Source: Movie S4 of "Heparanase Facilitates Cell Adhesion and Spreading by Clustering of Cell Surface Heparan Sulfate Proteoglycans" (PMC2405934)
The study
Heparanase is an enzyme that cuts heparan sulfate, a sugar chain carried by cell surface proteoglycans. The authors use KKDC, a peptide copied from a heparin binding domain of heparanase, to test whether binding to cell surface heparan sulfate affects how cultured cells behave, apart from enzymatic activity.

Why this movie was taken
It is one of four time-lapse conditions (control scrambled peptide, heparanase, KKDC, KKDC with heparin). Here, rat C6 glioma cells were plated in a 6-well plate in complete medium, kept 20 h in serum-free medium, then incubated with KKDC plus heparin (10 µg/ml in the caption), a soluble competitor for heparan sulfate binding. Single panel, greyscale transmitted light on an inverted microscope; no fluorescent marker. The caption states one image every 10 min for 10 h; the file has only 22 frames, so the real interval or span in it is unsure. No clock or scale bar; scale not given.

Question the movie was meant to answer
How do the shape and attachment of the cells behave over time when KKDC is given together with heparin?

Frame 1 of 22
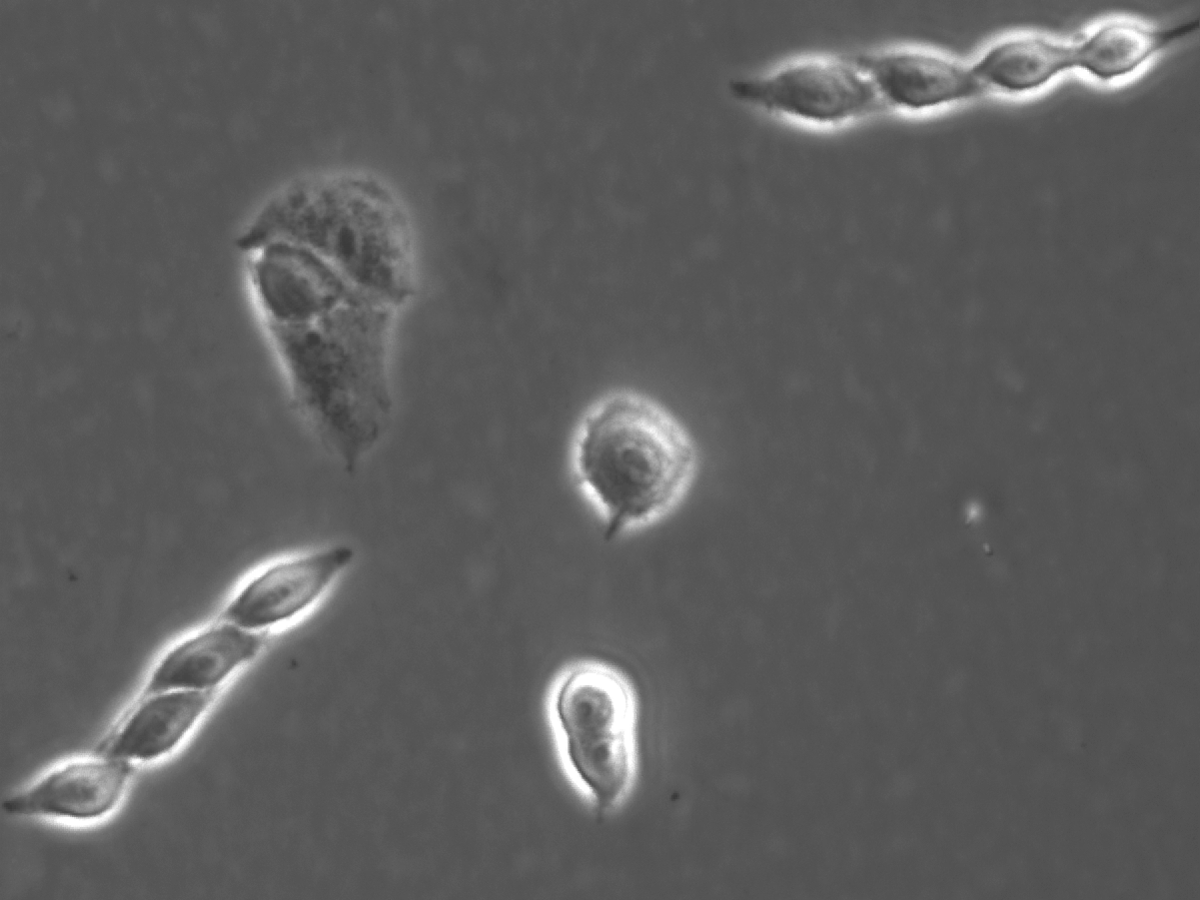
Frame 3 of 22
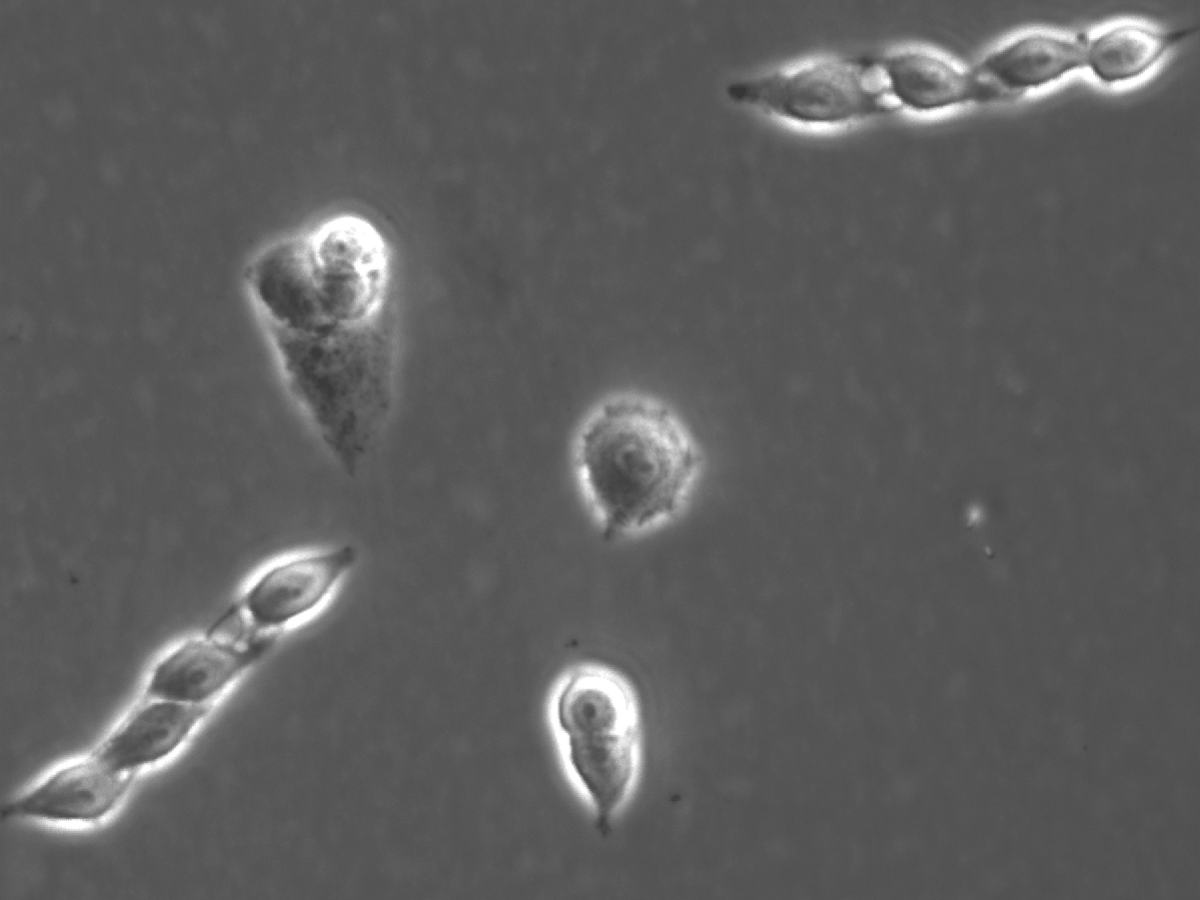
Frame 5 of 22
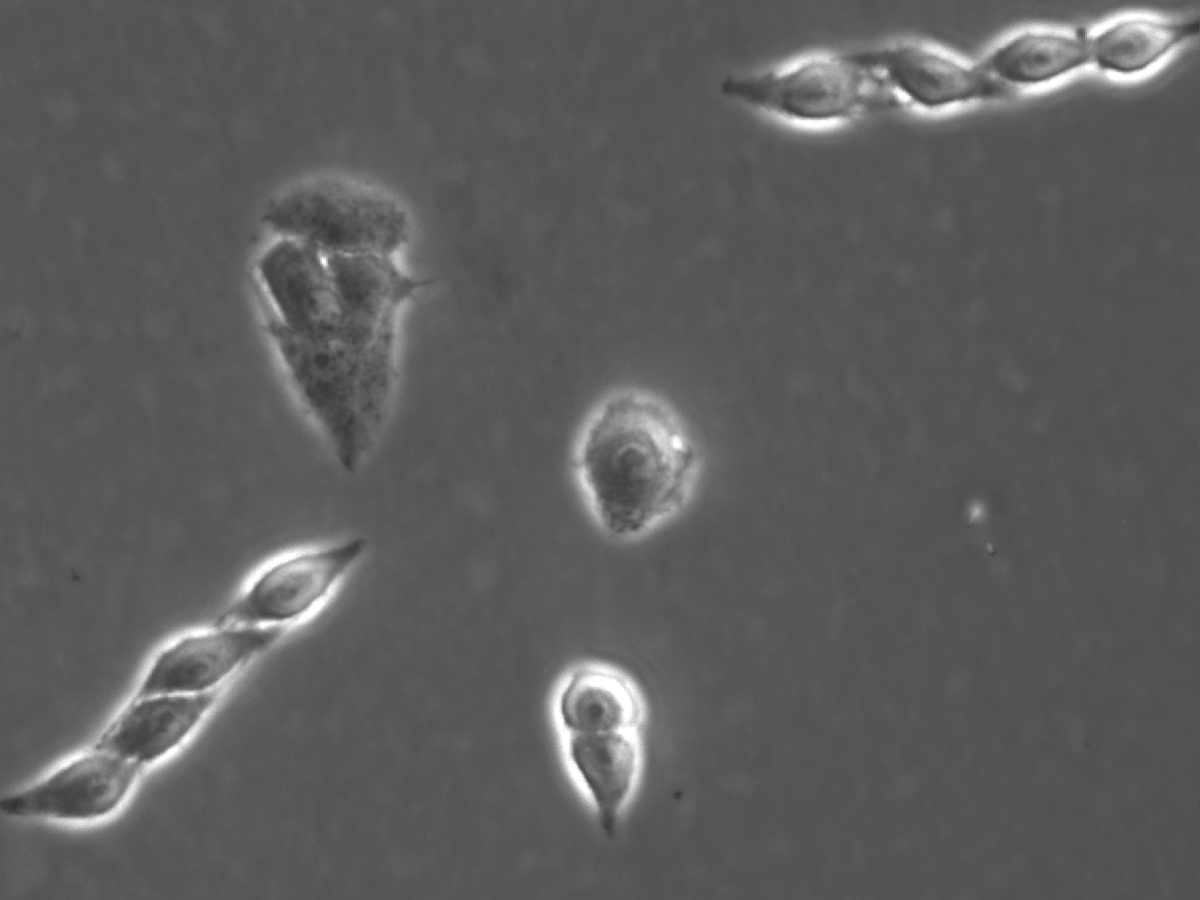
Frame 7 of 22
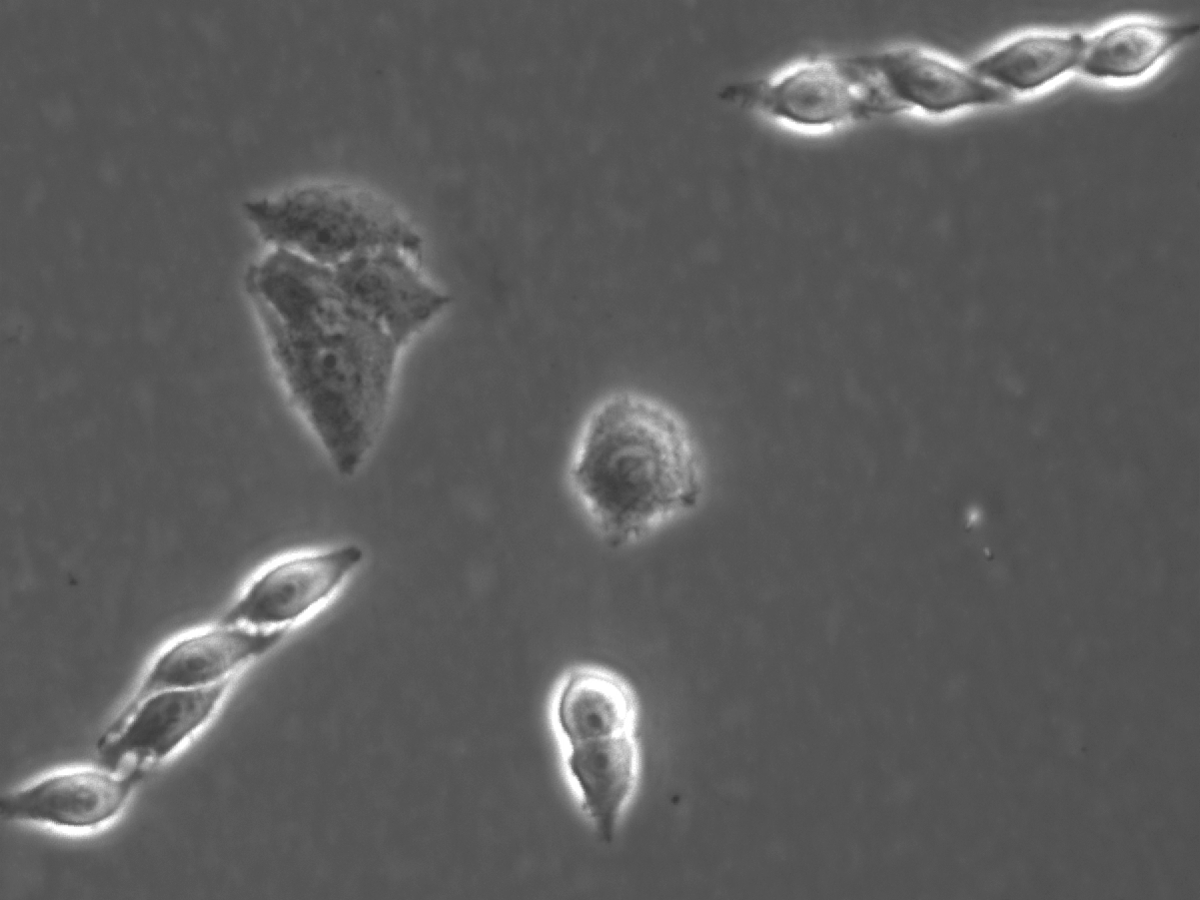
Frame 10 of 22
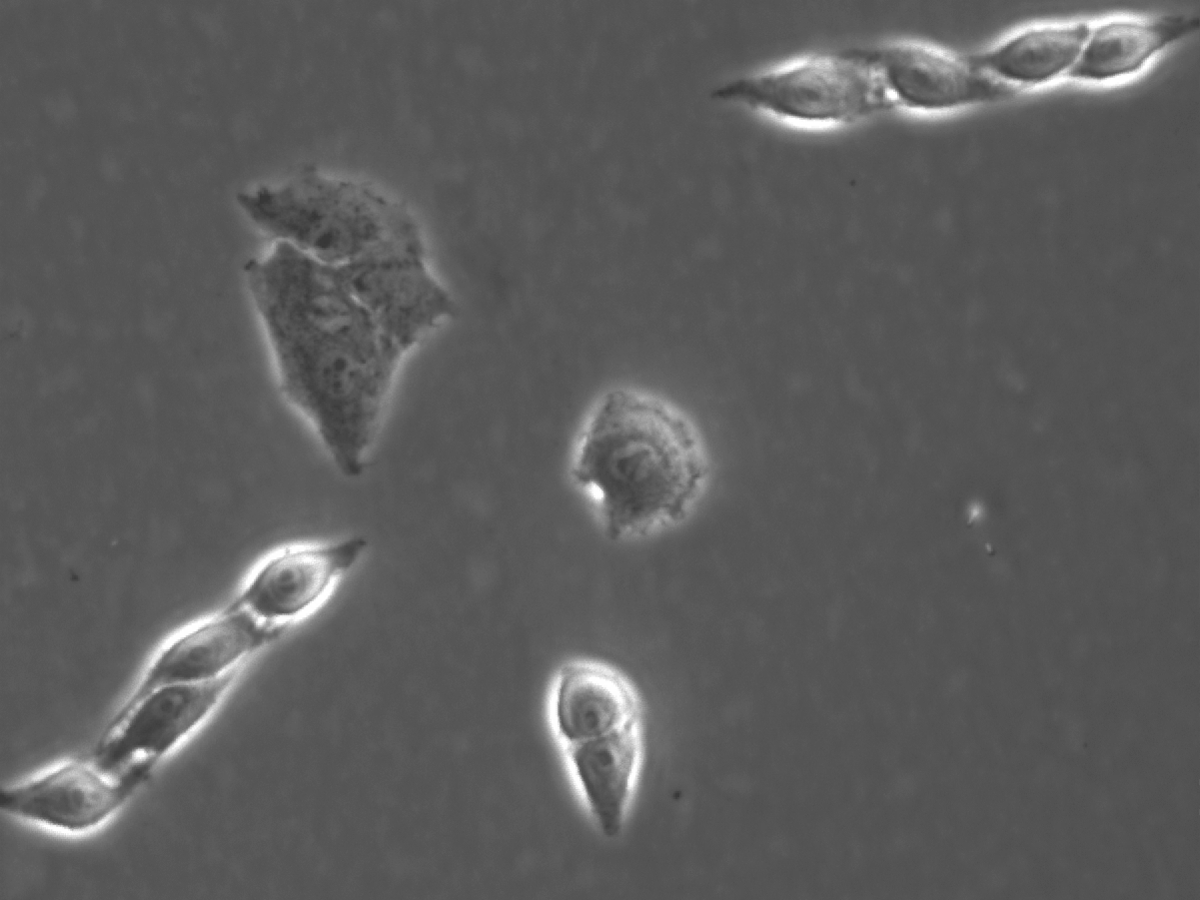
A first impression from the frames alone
The likely mitoses are confined to the initially spread cells; no thick cell is seen to divide. Frames: the flat cluster starts with three cells. One rounds and becomes two (frames 2-5). The other two are round or compact at frame 22. None of the roughly eleven thick cells visibly rounds and splits. Established: in adherent cells, spreading and integrin signalling promote cell cycle entry. Inference: in low serum, cell shape may decide which C6 cells keep cycling, or cells already committed to cycling may be the ones that spread. A peptide that changes spreading could then also change division, and division and re-spreading would change any cell-area measure. The cluster may be one clone, so the three events are not independent. Two of the three mitoses are inferred without a completed division.

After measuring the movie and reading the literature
Flat-cells-only division does not hold in sister movies
In this one field every seen or suspected division is in a single group of three cells, one of which was compact from the start, while in a sister movie five of nine compact cells divided, and this movie is frame for frame the same as the one labelled as the control.

The tests this claim most needs cannot be run: several fields of one condition, lineage, and a cell cycle marker. The one that could be run, looking for division of compact cells in the sister movies, came out against a general shape rule.

The first reader saw that divisions in this field lie in one flat group and asked whether shape decides which starved C6 cells keep cycling. The pattern is there but smaller than stated. One of three cluster cells rounds and splits. A second, flat one loses its nuclear outline and is a sphere in the last frame, probably entering mitosis. The third was compact from the start, about 4,300 square pixels against about 13,000 for its neighbours; a bar-like figure inside it only hints at mitosis. None of ten thick cells divides. The lone cell flattens and does not divide.

In S3, five of nine separate compact cells divide, four of them measured at 3,850-4,670 square pixels just before. In S2, two of six round or compact cells along a file are seen to divide; one had been round since frame 1, so is weaker evidence. Flat cells divide in both movies. A compact shape therefore does not bar mitosis in these cells under those labels.

Results on the other side: thick cells here (0 of 10) and in S3 (5 of 9) do differ, p=0.011, so treatment, field or cycle phase may matter; and two or three cluster events against none of eleven give p=0.033 or 0.003. Those values count unfinished events and possible sisters as independent. By group p=0.20, and with the completed division alone p=0.21. Sister cycle times are correlated, so a patch of division needs no shape rule; that this cluster is a clone is untested. Spreading raising DNA synthesis is known in tumour cells.

Movie S1, labelled control peptide, and Movie S4, labelled KKDC plus heparin, are pixel-identical in 22 of 22 frames. At least one label or upload is wrong; I cannot say which or why. Figure 3A shows separate stills at another time and heparin dose, so this touches the movies and not that figure.

The passages I read do not discuss division. Rounding and re-spreading could disturb area measures, but I found no C6 area measure in those passages or Figure 3. I score the finding low: a small-field coincidence is the likeliest reading, and no new biology is shown.

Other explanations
(A) Shape decides which starved C6 cells keep cycling, at least without spreading treatment. For: 0 of 10 thick cells divide; known spreading link. Against: 5 of 9 (S3) and 2 of 6 (S2) compact cells divide; the middle cell was compact; the lone cell flattened without dividing. About 12%. (B) Cells already cycling are the ones that spread. For: two of three candidates large and flat at frame 1. Against: same compact divisions; no marker. About 13%. (C) Frame 22 rounding is not mitosis. For: last frame. Against: smooth sphere, lost nuclear outline, likeness to frame 2. About 15% for the bottom cell, 35% for the middle one; would only weaken the observation. (D) Thick-cell mitoses missed between frames. Against: daughters would remain, count stays 10. Under 3%. (E) Wrong label: S1 and S4 are one recording (22 of 22 frames), so at least one label is wrong; which one cannot be told. C, D and E are not alternatives to A and B.

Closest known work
Nearest opened: PMC9323815 (opened, passages): in single breast cancer cells on micropatterns the BrdU-positive fraction rises with spread area, not elongation. Same: spreading linked to cell cycle in tumour cells. Differs: imposed shape, other cell line, growth medium, DNA synthesis not mitosis. PMC8343065 (opened, passages): review; uneven cycle entry within clones and sister cycle-time correlation of about 0.5. Same: patchy division without a shape rule. Differs: not C6, not shape. PMC10104879 (not opened, abstract): adherent cells reduce adhesion and round at mitosis. PMC4923853 (not opened, abstract): adhesion area versus spreading area in stem cells. Left as new biology: nothing shown. I found no published note of the S1/S4 identity, which is a record problem and not a biological finding.

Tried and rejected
Automatic group areas: mask took in the halo and leaked in dark flat cells; only the halo fraction kept, areas outlined by hand. S1 as a replicate: rejected, identical in 22 of 22 frames; S2 and S3 frame 1 differ by a mean of 32.6 grey levels. My first S3 denominator, roughly 11, was replaced by a count at frame 1 of 9 separate compact cells; p is 0.011 with 9, 0.033 with 10, 0.035 with 11. Dating in hours: rejected, 22 or 25 frames do not fit the caption. Clone assignment: untestable.

